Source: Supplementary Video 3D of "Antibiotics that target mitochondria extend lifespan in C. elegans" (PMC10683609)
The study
The authors give adult C. elegans drugs that act on mitochondria or metabolism (doxycycline, azithromycin, DPI, vitamin C), alone or combined, and assess survival, body movement, pharyngeal pumping, lipofuscin autofluorescence and ATP.

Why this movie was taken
It belongs to a set of four (3A-3D) recorded after 19 days of treatment counted from the young adult stage. The four groups were control, doxycycline plus azithromycin (1 µM each), vitamin C alone (250 µM), and all three together. Which group this file shows is not certain: the text cites 3D with the double combination, but it may be the triple one. Wild-type N2 worms were kept on solid agar plates at 20 °C with FUdR (blocks hatching of progeny) and heat-killed OP50 bacteria. Single panel showing one worm, recorded on an EVOS imaging system, apparently in transmitted light; there is no fluorescent marker. Frame interval not stated and no clock printed. Scale bar 200 µm.

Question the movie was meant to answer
At this age and after this treatment, does the worm show any body movement or pharyngeal pumping, and how much?

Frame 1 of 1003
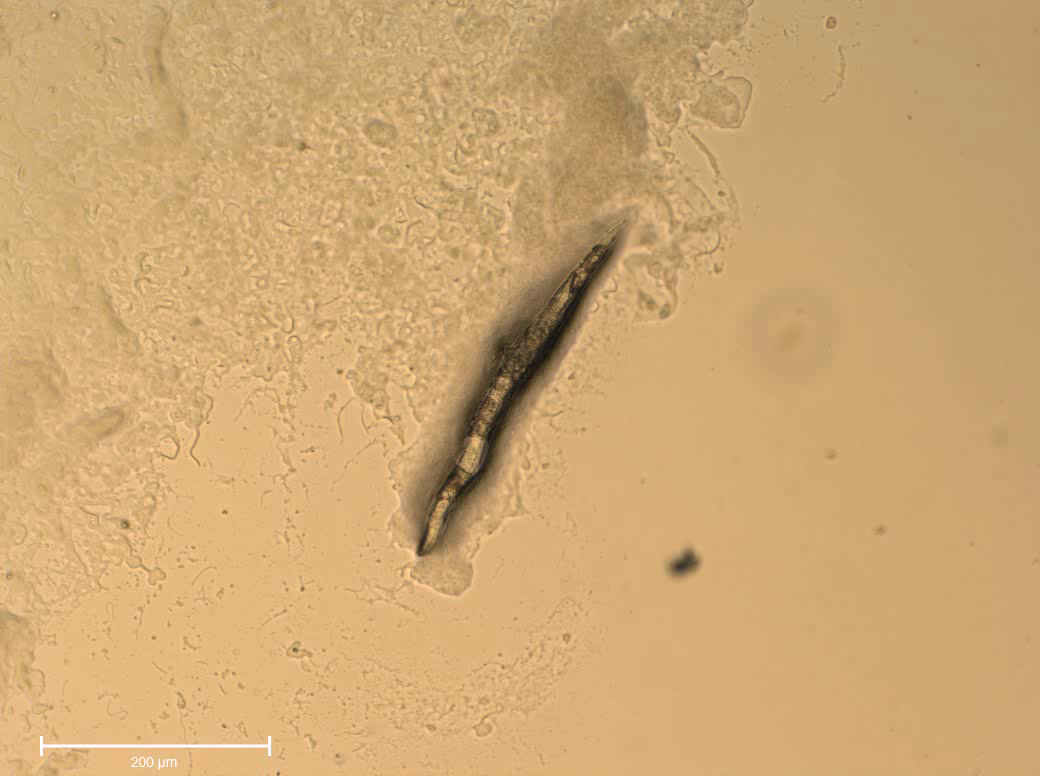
The system is an old C. elegans hermaphrodite, in which two muscle systems can be judged without a label. Body-wall muscle, driven by motor neurons, contracts alternately on the dorsal and ventral sides to send bends along the body. The pharynx, a separate muscular pump with its own neurons, draws in bacteria and crushes them with the grinder in its terminal bulb before they pass to the intestine. Both need ATP and calcium handling, and in other studies both decline with age. The test is how much of either persists after 19 days of treatment.

The worm lies at the ragged edge of the bacterial food, nearly straight apart from a shallow kink near one end, so it holds no sinusoidal crawling posture. That end is the head: a clear, rod-shaped pharynx ends in a bulb with a small ring-like grinder, followed by dark anterior gut and a large clear compartment, probably distended intestine. At the other end the gut stops short of a fine, clear tail. A bulge near mid-body could be the vulva. By the scale bar the animal is only about 350 µm long and its pharynx about 60 µm, the length reported at hatching, against about 130 µm in a young adult (PMC4856095). Its proportions are adult, not larval, and adults in the companion recordings also measure short by their bars, so the bar probably understates size; shrinkage or tilt may add to this. One frame cannot show whether the worm is alive, moving or pumping.

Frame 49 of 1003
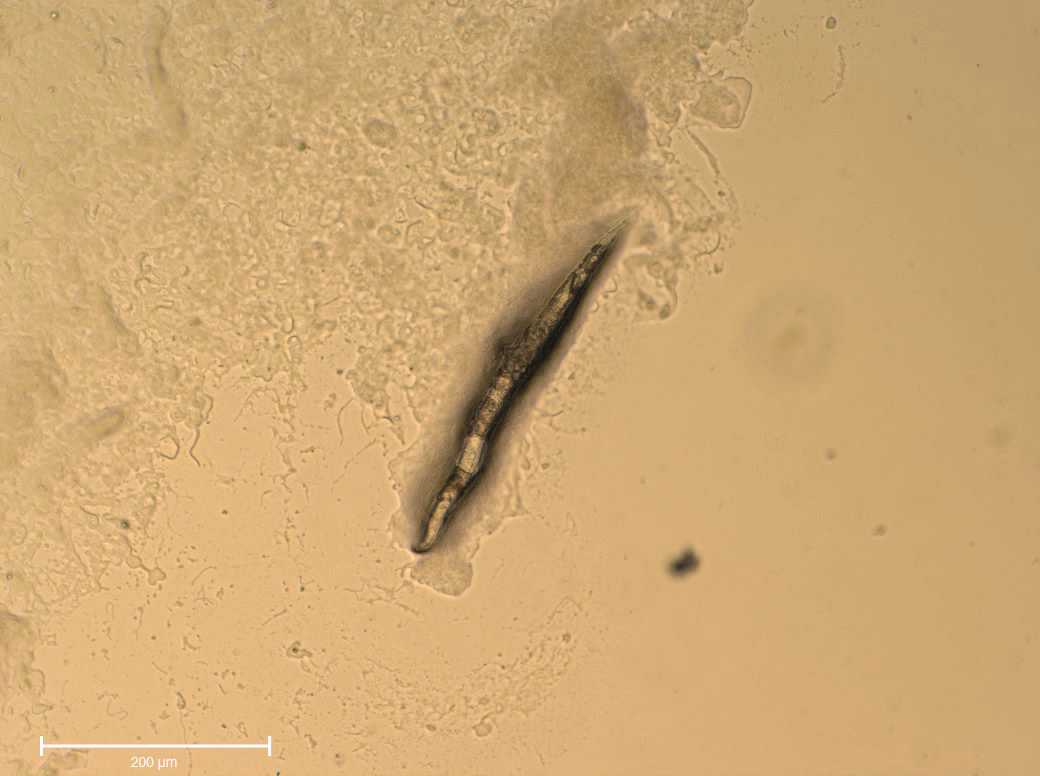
The worm is alive and can still contract muscle locally: the tip of the head flexes to one side, the side that carries the mid-body bulge, turning from in line with the body to a small hook. The tip swings about 4 µm by the printed scale within the first half of this interval and is then largely held, while the food edge stays fixed, so stage drift does not explain it. Just behind, the shallow kink beside the large clear gut compartment eases slightly, but the trunk and tail barely shift and no wave travels backward.

In C. elegans, head and neck muscles receive much of their input from motor neurons of the nerve ring and can bend independently of the trunk. Old worms that no longer crawl often still move the head or tail, and this animal fits that state, though it could simply be resting. The held posture probably reflects sustained contraction on one side. The grinder moves with the head and shows no separate stroke that I can see.

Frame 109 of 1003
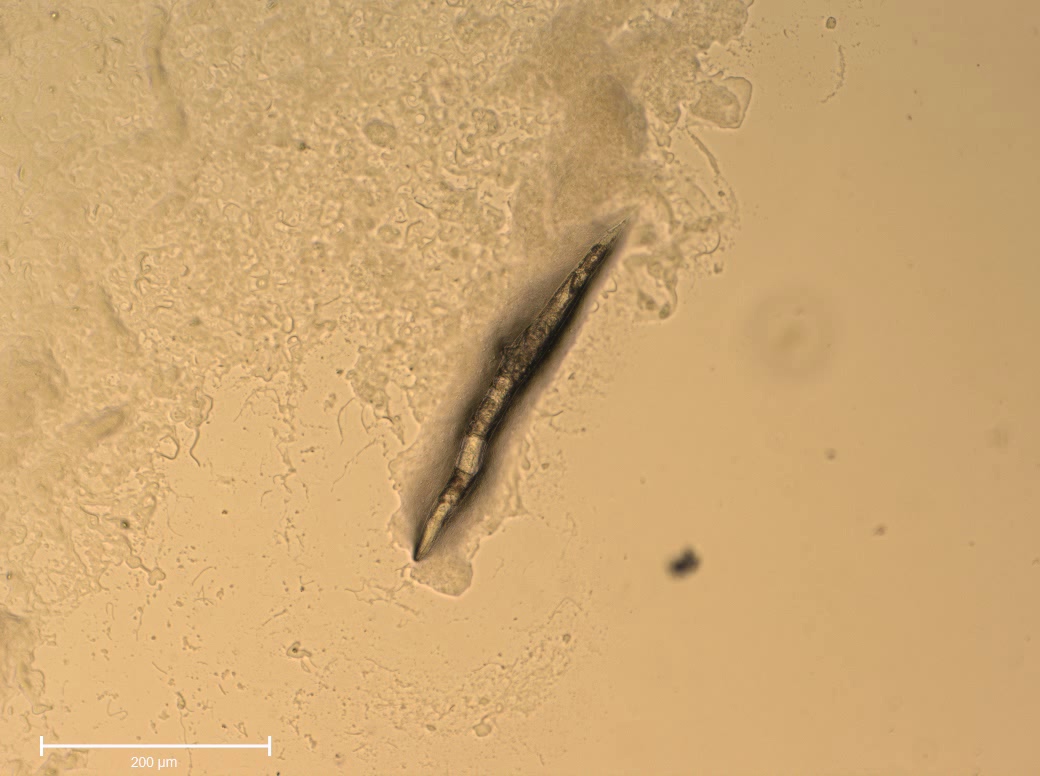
The animal holds its head bend for most of this interval, then releases it quickly: the tip stays hooked through about five-sixths of the frames and swings straight within the last ten, reaching about 5 µm outward as it does so. A held posture followed by a sudden reversal strengthens the case for muscle under nervous control over slow settling of a limp body. Either the contracted muscles relaxed, letting internal pressure and the elastic cuticle straighten the tip, or muscles on the opposite side pulled it back; the frames cannot separate these.

The trunk and tail hardly shift, and no bend spreads along the body, so movement remains local, without propulsion. This fits the reduced movement of old worms, but a pause in crawling would look similar.

While the head is held still, the grinder in the terminal bulb is easy to follow and makes no visible stroke. Feeding therefore appears to be paused during the hold, although a stroke shorter than the time between frames would escape notice.

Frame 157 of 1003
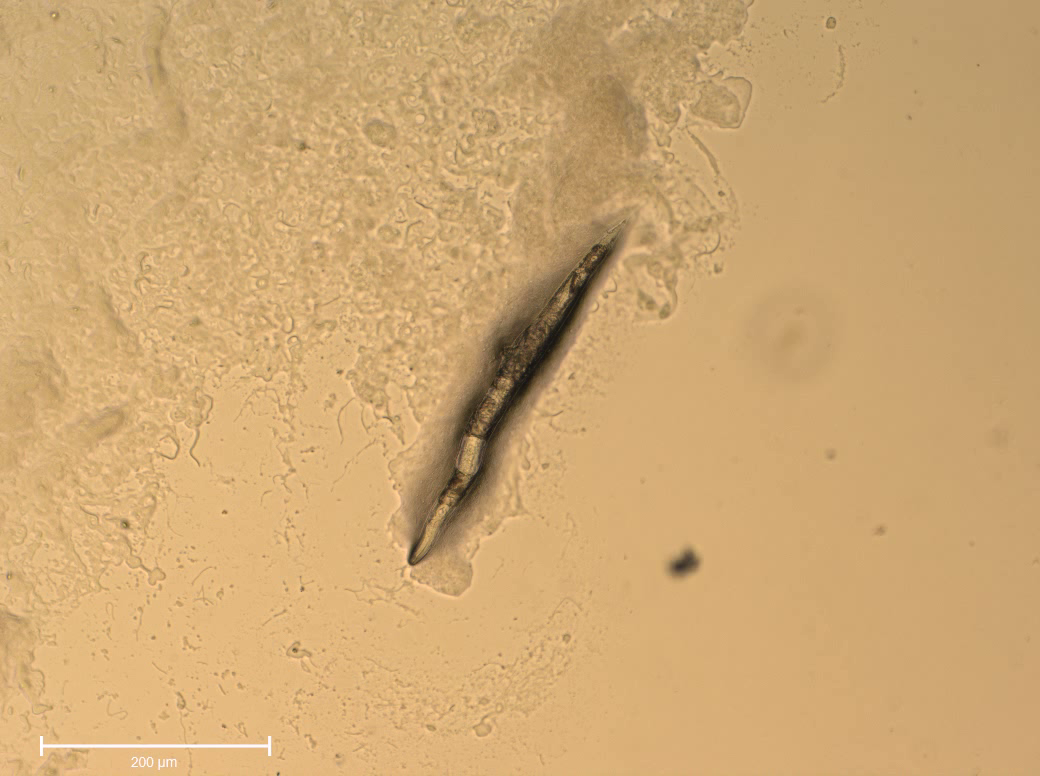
The head keeps extending after its release, then begins a new small bend, again without moving the worm along. Over roughly the first two-thirds of the interval the tip reaches about 5 µm further out and the pharynx lies straighter and longer, so the previous quick step was only the start of the relaxation. Continued loss of tension in lengthwise muscle, with pressure and cuticle pushing the head out, probably accounts for this. The tip then swings about 3 µm back toward the side of the first hook, a shallower bend than before.

Just behind the pharynx, the flank beside the large clear gut compartment changes outline slightly, so the muscle activity may extend a short way back, but the trunk and tail hold their position and no bend travels along them.

Repeated changes of posture point to motor neurons that still intermittently drive nearby body-wall muscle. The missing body wave could reflect age-related weakness of trunk muscle or its innervation, or simply rest. The grinder moves with the extending pharynx, without a separate stroke that I can recognise.

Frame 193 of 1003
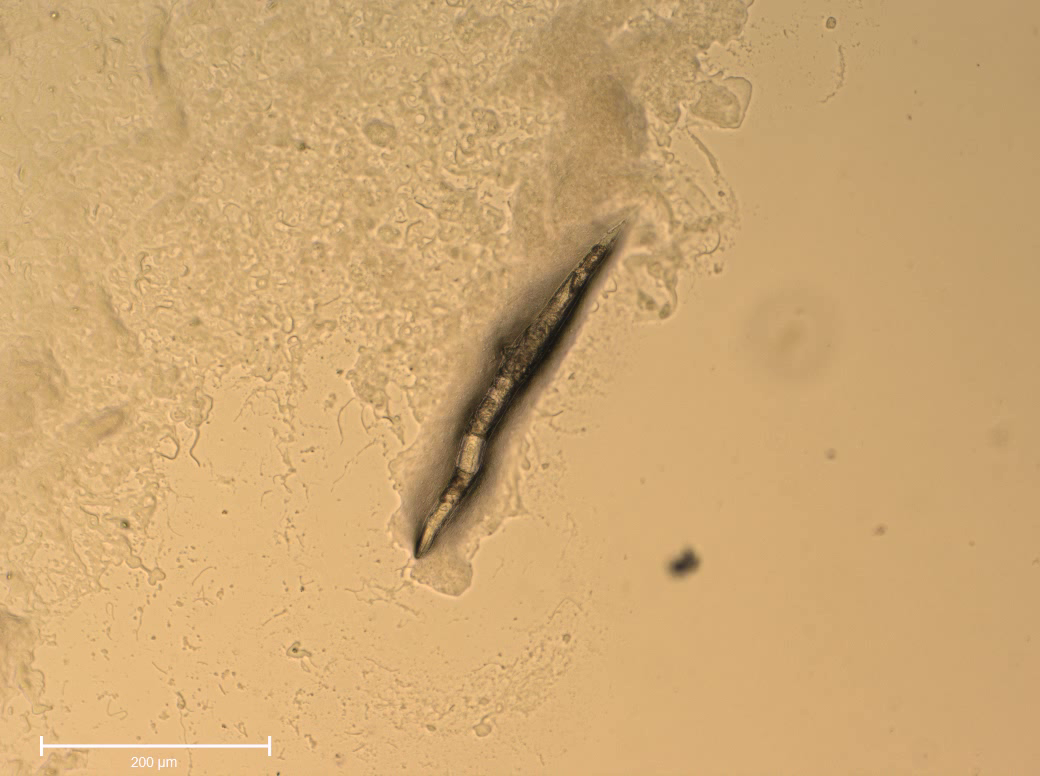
The worm now draws its head back and bends more sharply behind it, so the body-wall muscle there can do more than swing the tip sideways. After little change in the first third of the interval, the tip retreats gradually, ending about 8 µm closer to the trunk, while the kink beside the large clear gut compartment deepens. The food patch around the tip stays in place, so the worm itself is moving. These muscles run lengthwise: contraction on one side would deepen the kink and pull the tip back, while contraction on both sides would shorten the region. The terminal bulb retreats about 3 µm with the tip, so the pull acts on the neck as well as on the head. Tilt out of focus could exaggerate the shortening.

The slow build-up contrasts with the earlier quick straightening and suggests graded contraction. The trunk and tail still do not join in, and nothing propels the animal. The grinder is carried back with the pharynx and shows no recognisable stroke of its own.

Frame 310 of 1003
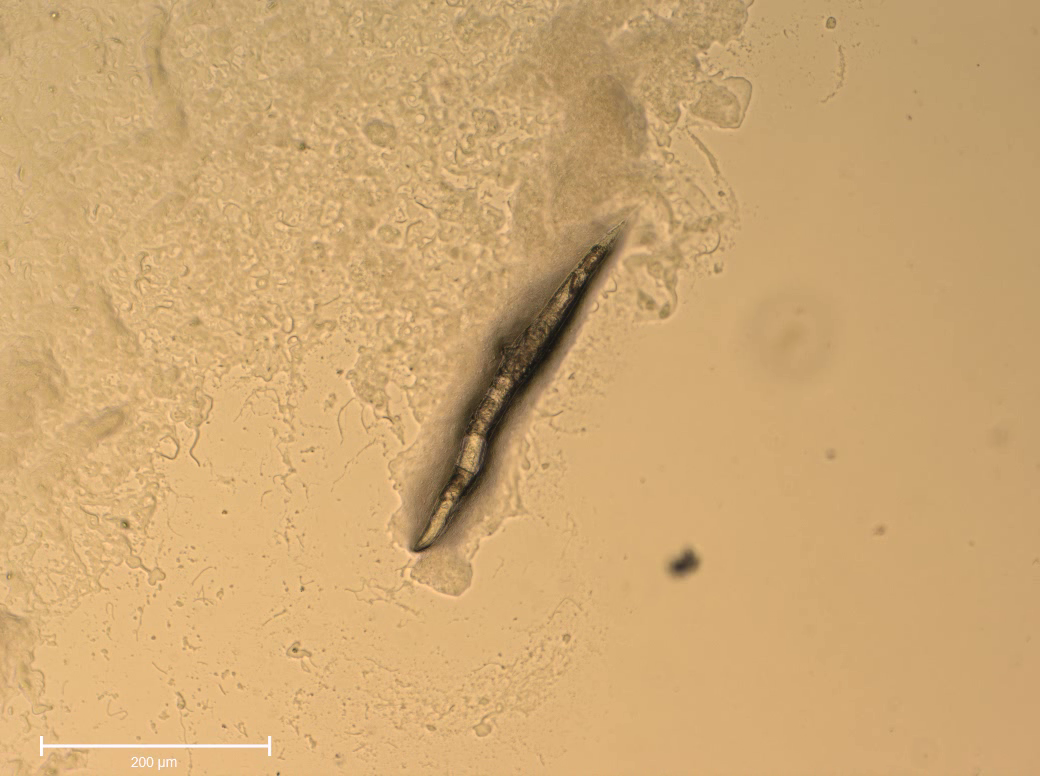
The worm reverses its earlier withdrawal and then pulls back again, so the head and neck muscles can still pass from shortening to release and back. The head slowly reaches about 5 µm outward over the first half to two-thirds of the interval, then retreats in the last third as its tip curls toward the bulge side, moving roughly 10 µm in all. Release of the lengthwise muscles probably let body pressure and the elastic cuticle extend the head; renewed contraction, stronger on one side, would then shorten and curl it.

The bend beside the large clear gut compartment changes little by comparison, and the trunk still does not join in. Repeated excitation without spread continues to fit weak or uncoordinated trunk drive, though rest remains possible. The movement resembles weak searching, in which a worm sweeps its nose over food without crawling. The grinder keeps its place within the moving pharynx and makes no recognisable stroke.

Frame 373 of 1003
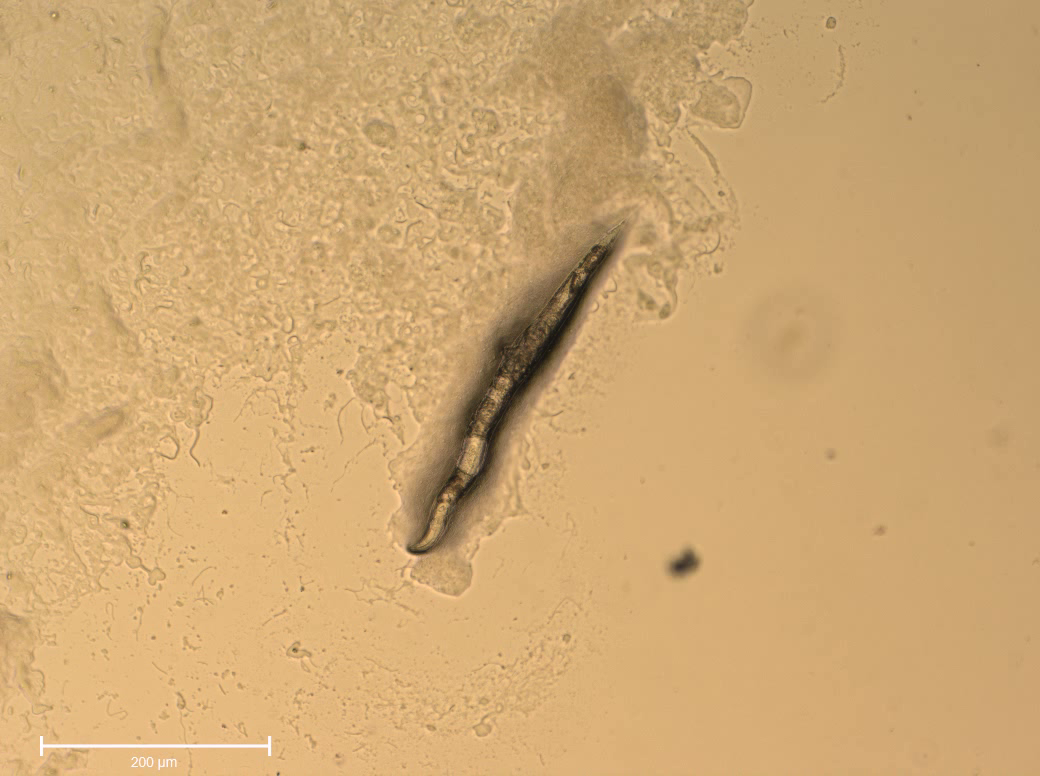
The worm builds its sideways curl into a full hook by a graded contraction, so the motor drive to the head is sustained, not a brief twitch. The curl deepens over most of the interval and is still held at the end. The tip itself moves only a few micrometres, while the pharyngeal region behind it bows, adding a counter-bend between the hook and the older kink by the large clear gut compartment. Neighbouring stretches therefore curve in opposite directions.

In C. elegans, opposite bends along the body usually come from dorsal muscle contracting at one level and ventral muscle at the next. A short piece of that pattern may survive here, but one-sided shortening against a tip stuck to the food or held by the surface film could also buckle the region passively.

The trunk and tail stay still, so no bend propagates and no thrust results. The rod-shaped pharynx bends passively inside the hook, and its grinder makes no recognisable stroke.

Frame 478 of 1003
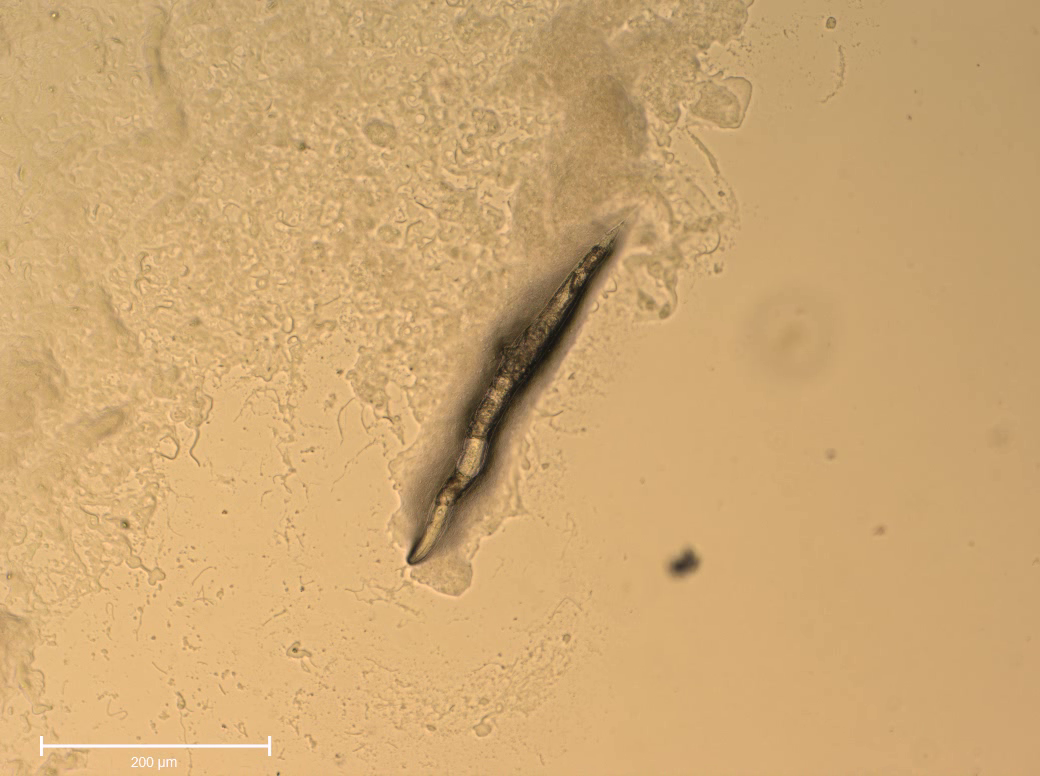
The worm holds its hooked head under sustained tension, then lets go quickly: the hook and the counter-bend behind it persist for about five-sixths of the interval, then both open out in the last sixth as the tip reaches roughly 12 µm outward, the fastest movement so far. This is the second long hold ended by rapid straightening, so a slow build-up and faster release may be a recurring pattern here. Calcium-dependent contraction on one side probably maintains the curl; when motor drive falls, body pressure and the elastic cuticle could straighten it. Opposing muscle, or a tip suddenly freed from food or surface film, could also produce the quick step.

That the two bends open together favours mechanical coupling over a surviving fragment of the crawling wave, though coordinated relaxation would look similar. The kink beside the large clear gut compartment remains, and the trunk still gives no propagating bend.

During the long hold the grinder makes no visible stroke. As the head extends, a bright spot appears within the grinder over about ten frames and stays. The pharynx may be stretched open or rolled by the release; a pump stroke would normally reverse at once.

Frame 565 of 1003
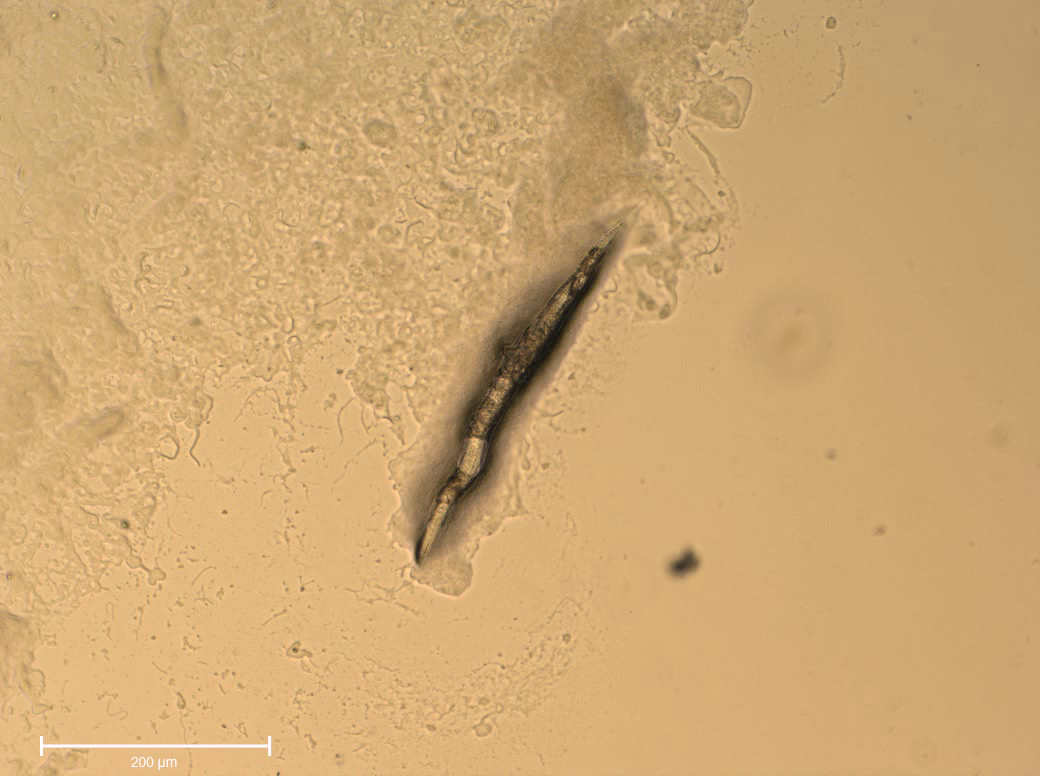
The worm first holds its head fully extended, then begins to draw it back while turning to the other side. For about four-fifths of the interval the reach hardly changes, but the tip slowly drifts about 4 µm sideways and the pharynx loses the curve left from the hook. In the last fifth the tip retreats about 5 µm. Tension probably passed from muscle on the bulge side to muscle opposite, and lengthwise shortening then set in; the neck takes part, since the terminal bulb retreats too.

The tip slides across the patch of food while the patch stays put, so it is not firmly stuck now, which slightly weakens adhesion as a cause of the earlier buckling.

The middle of the trunk is still, but dark contents of the gut near the tail slip about 3 µm toward the head, early in the hold, and stay there. Muscle near the tail may have squeezed the gut, or pressure released by the extending head may have let its contents move; tilt could add to the shift. During the hold the grinder shows no visible stroke.

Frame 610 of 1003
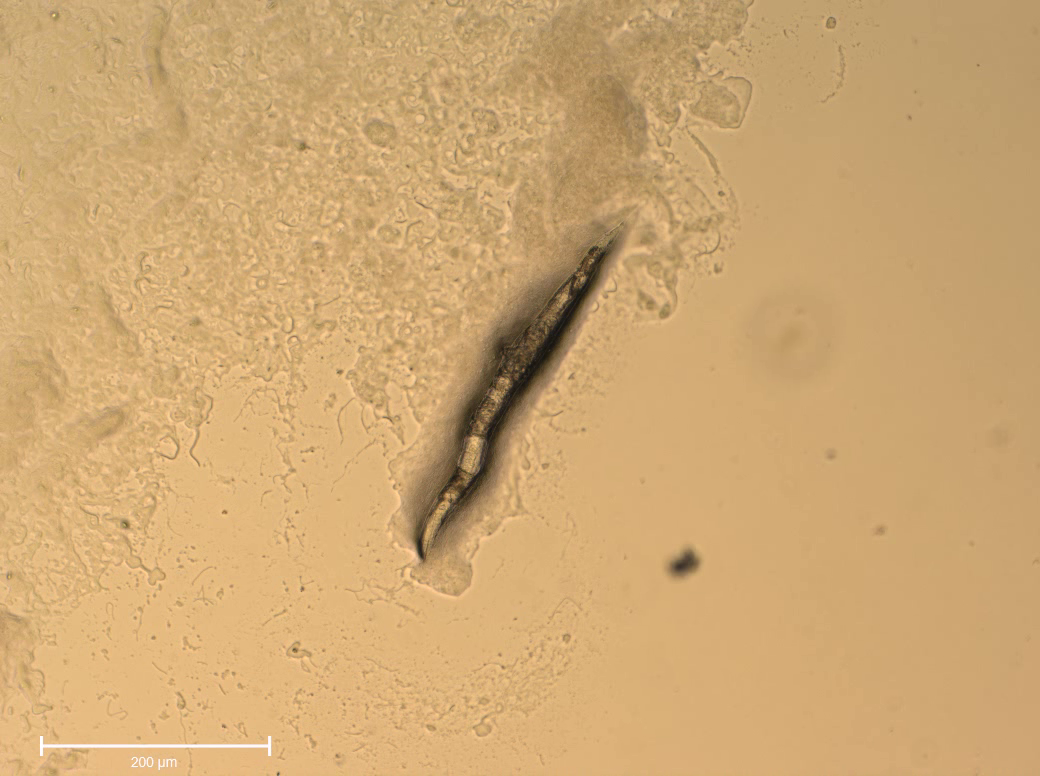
The worm now curls its head to the opposite side from the earlier hooks, so muscles on both sides of the head can still contract. Over the interval the straight pharynx gradually becomes an arc, bowing about 3 µm, and the tip moves about 5 µm, mostly back toward the trunk. Because C. elegans lies on its left or right side, the two directions normally correspond to dorsal and ventral muscle. Lengthwise muscle on the newly concave side is probably shortening under rising motor drive.

Behind the pharynx, the dark neck shifts sideways, the old kink eases, and the large clear gut compartment becomes less angular, moving back by about 1 µm. The persistent kink is therefore not a fixed deformity. Muscle around it may be relaxing or contracting, or the curl may simply be pulling the softer tissue and gut into a new shape.

Most of the trunk stays still, so this is a local change of side and not a propagating body wave. The compartment's change follows the bending, and the grinder shows no rhythmic stroke.

